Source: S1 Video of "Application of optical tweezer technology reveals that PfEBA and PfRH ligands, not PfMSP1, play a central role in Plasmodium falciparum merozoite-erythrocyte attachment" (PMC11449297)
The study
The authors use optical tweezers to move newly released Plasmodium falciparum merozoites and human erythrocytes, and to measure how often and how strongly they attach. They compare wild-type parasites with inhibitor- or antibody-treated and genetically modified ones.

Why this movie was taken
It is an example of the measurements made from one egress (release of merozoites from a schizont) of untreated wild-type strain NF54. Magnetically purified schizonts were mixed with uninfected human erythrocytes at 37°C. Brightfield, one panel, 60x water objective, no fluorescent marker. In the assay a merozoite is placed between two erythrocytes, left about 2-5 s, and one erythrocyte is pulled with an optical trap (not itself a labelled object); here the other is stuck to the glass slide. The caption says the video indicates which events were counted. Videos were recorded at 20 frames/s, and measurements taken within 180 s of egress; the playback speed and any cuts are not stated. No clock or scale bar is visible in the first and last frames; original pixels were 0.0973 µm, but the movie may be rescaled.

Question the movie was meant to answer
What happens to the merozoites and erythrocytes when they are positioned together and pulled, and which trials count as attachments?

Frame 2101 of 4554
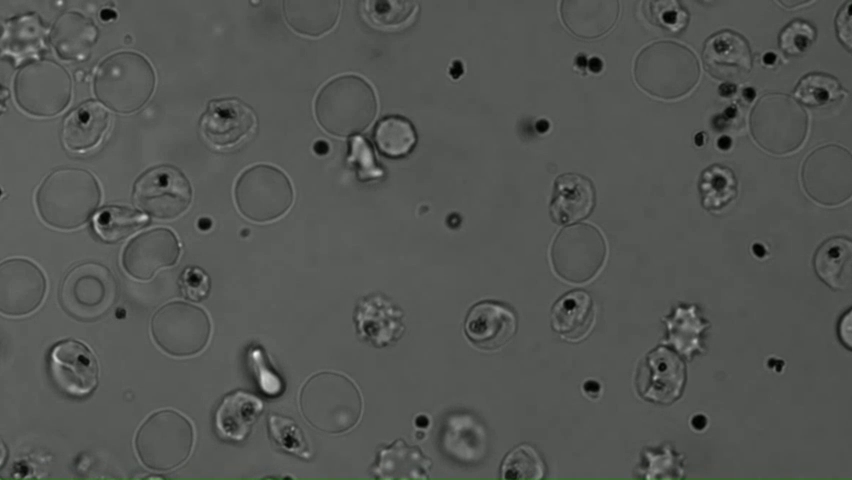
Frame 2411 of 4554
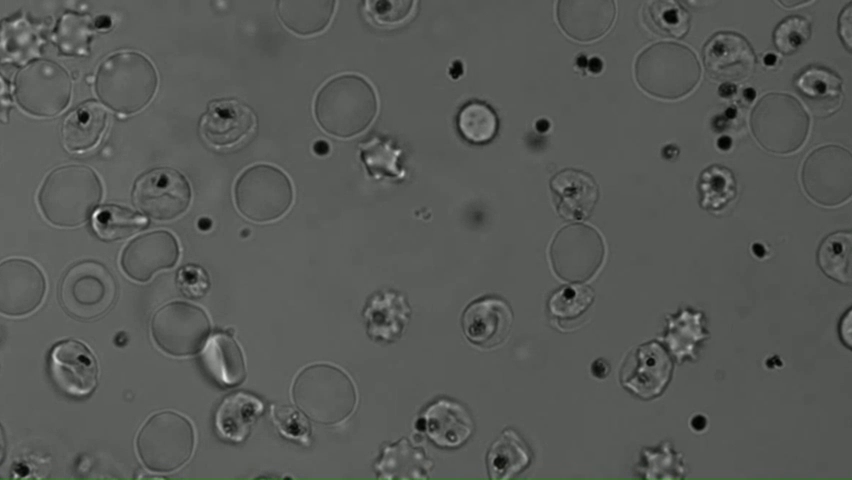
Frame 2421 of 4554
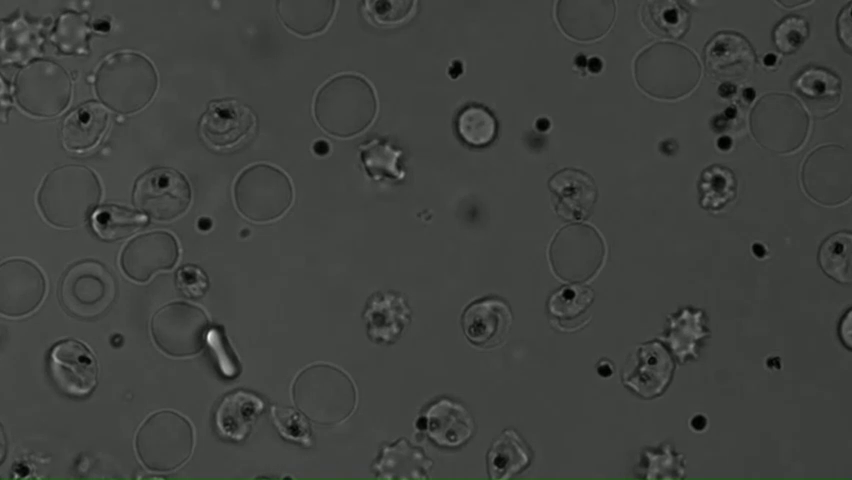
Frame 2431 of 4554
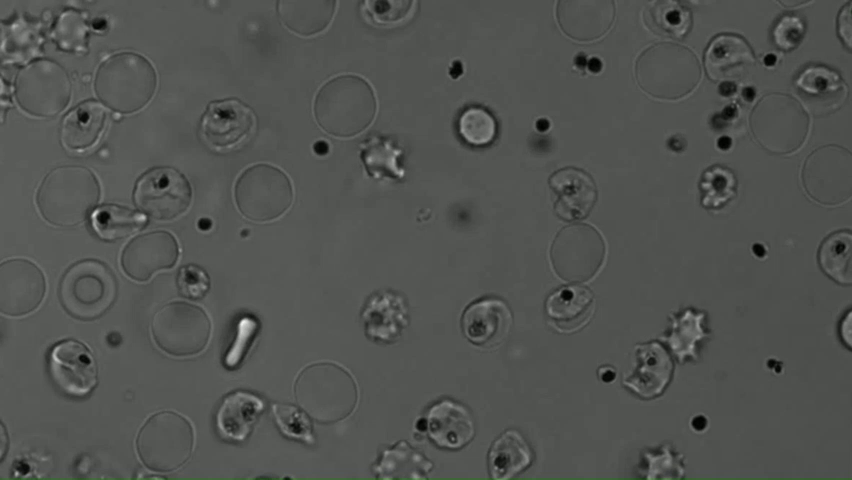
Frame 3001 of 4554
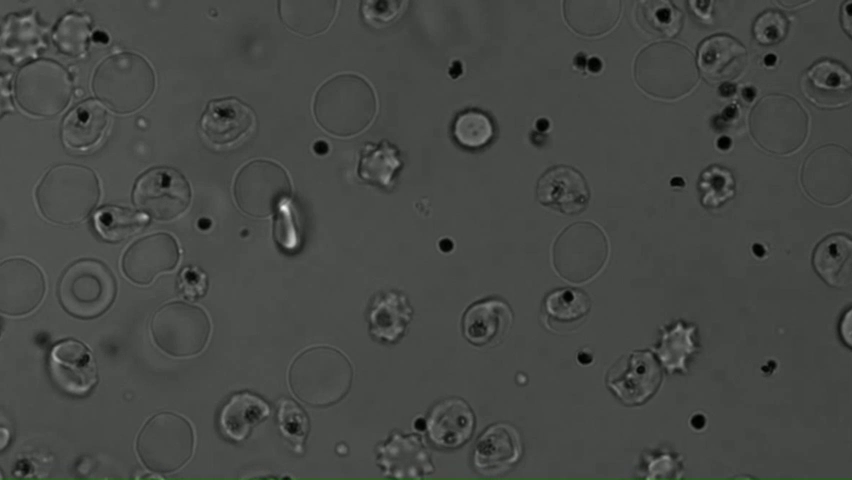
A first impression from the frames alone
A trapped erythrocyte buckles, becomes an echinocyte after its second scored attachment, and does not recover. Seen: the cell is a smooth edge-on disc at 1821, carries a small bead on its flank at 1951, is folded at 2081-2211, has sharp spicules by 2341, and is still crenated at 4551. The long spicule later shortens into blunter points. Established: in other work crenation follows merozoite deformation and depends on RH5-basigin, and it can occur without entry. Inference: the merozoite may have reached rhoptry discharge even though the mechanical bond to the partner broke, so breaking a bridge need not end the invasion sequence on the other cell. Trap exposure and contact with the spheroechinocyte are competing causes.

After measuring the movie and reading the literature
A pulled red cell turns spiky after contact
One red blood cell that had been trapped, touched by malaria parasites and pulled away changed from a smooth disc to a spiky ball and stayed spiky to the end of the movie, which looks like the known reaction of red cells to an invading parasite and is something the authors say they excluded from measurement.

Tests that would decide the cause (trapping without merozoites, RH5 or basigin block, a calcium or rhoptry marker) are not available here. What follows concerns one cell.

When a malaria merozoite attacks a red cell, the cell often turns spiky (echinocytosis). The first reader saw one trapped erythrocyte do this after being pulled in the tweezers assay, and suggested that the parasite had reached rhoptry discharge although its bridge to the second cell broke.

The observation is real, in 1 of 2 trapped cells. The cell is freed during its second Attachment caption, 1641-1713. It is then a smooth edge-on disc with a bead on its flank. It bends from 1953, puts out a first point at or beside the bead at 2065-2081 and is fully spiky by 2337. It is still spiky, though blunter, at 4553. Eccentricity falls from 0.82-0.90 to 0.27-0.55, which records the change from edge-on disc to rounded cell; concavity count, solidity and texture failed as measures of spikes, so the spikes rest on inspection.

Merozoite contact is the likeliest cause (about 70%, inferred): merozoites touched this cell repeatedly, and the first spike rose where one appeared to sit. But contact was not sufficient elsewhere. The second trapped cell, also pulled, stayed smooth, as did 15 of 15 other discs, including a partner that several merozoites touched. The knobbly sphered neighbour and handling remain rivals; the sphere touched the opposite flank and was knobbly before egress. The six pulled cells in S2 and S3 are seen for under 100 frames after detachment, too short to test recurrence.

The deeper inference is untested. Brightfield does not report rhoptry discharge; the triggering contact is unknown, since the cell met merozoites in several trials and a bead stayed on it after the pull; entry is unresolved. "Does not recover" carries little weight: the movie ends about 2,200 frames later, roughly 90-110 s at an assumed 20-25 frames/s, while published echinocytosis lasts 5-10 minutes.

The biology is in print. Weiss and colleagues saw echinocytosis after most invasions, also without entry when the motor or the AMA1-RON2 junction was blocked, and not when RH5-basigin was blocked; they proposed rhoptry discharge as the trigger. The source paper states that erythrocytes undergoing echinocytosis are not measured; its Figs 1, 2, 4 and S1-S3 do not show it. What is left is one untreated example after forced detachment. Scoring echinocytosis against attachment history across the raw videos would test it.

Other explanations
1. Trap or handling damage, about 13%. For: repeatedly trapped, folded and pulled; no merozoite-free trapping control exists. Against: the second trapped cell, handled from about 1041 to the end, stayed smooth (1 cell); laser dose per cell unknown. The cells in S2 and S3 cannot be used against this.
2. Pressing against the small sphered, knobbly cell, about 10%. For: touching from about 1753 to about 2321, which covers the onset, and only this trapped cell had it. Against: the first spike is on the opposite flank, at the bead. The sphere was already dark-edged and knobbly by frame 65, before egress.
3. Spontaneous or glass-induced crenation, about 6%. For: crenated cells are present from the start. Against: 0 of 15 other discs crenated.
4. Rotation or focus change only, about 1%. Against: discrete spikes over more than 2,200 frames.

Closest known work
Nearest: PMC4344246 (Weiss 2015; passages opened). Same: spikes after merozoite contact, with entry in untreated parasites and without entry under cytochalasin D, R1 or RON2; none with RH5-basigin block; cytochalasin-treated merozoites often detach and contact further cells before triggering echinocytosis in one; R1/RON2 echinocytes often fail to return quickly. Differs: no tweezers, no forced detachment. Left as new: one untreated example after a forced detachment.
PMC10529537 (passages opened): timings; echinocytosis 40.9 s after entry, highly variable.
PMC9712106 (passages opened): calcium signal, then entry and echinocytosis; without PfRH5, deformation but no echinocytosis.
PMC11449297 (source, opened): echinocytosis as an exclusion rule.
PMC10113305 (search result only): PIEZO1 activation causes echinocytosis.

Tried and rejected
Automatic outline tracking failed for the second cell and the discs. Concavity count, solidity and texture did not work as spikiness measures. S2 and S3 were first taken as a weak negative and then rejected as controls, because they end 40-96 frames after detachment. Playback rate could not be derived. Entry or non-entry could not be resolved at high zoom. Searches for tweezers- or laser-induced echinocytosis with merozoites gave no closer case; the group's earlier tweezers paper was not found.

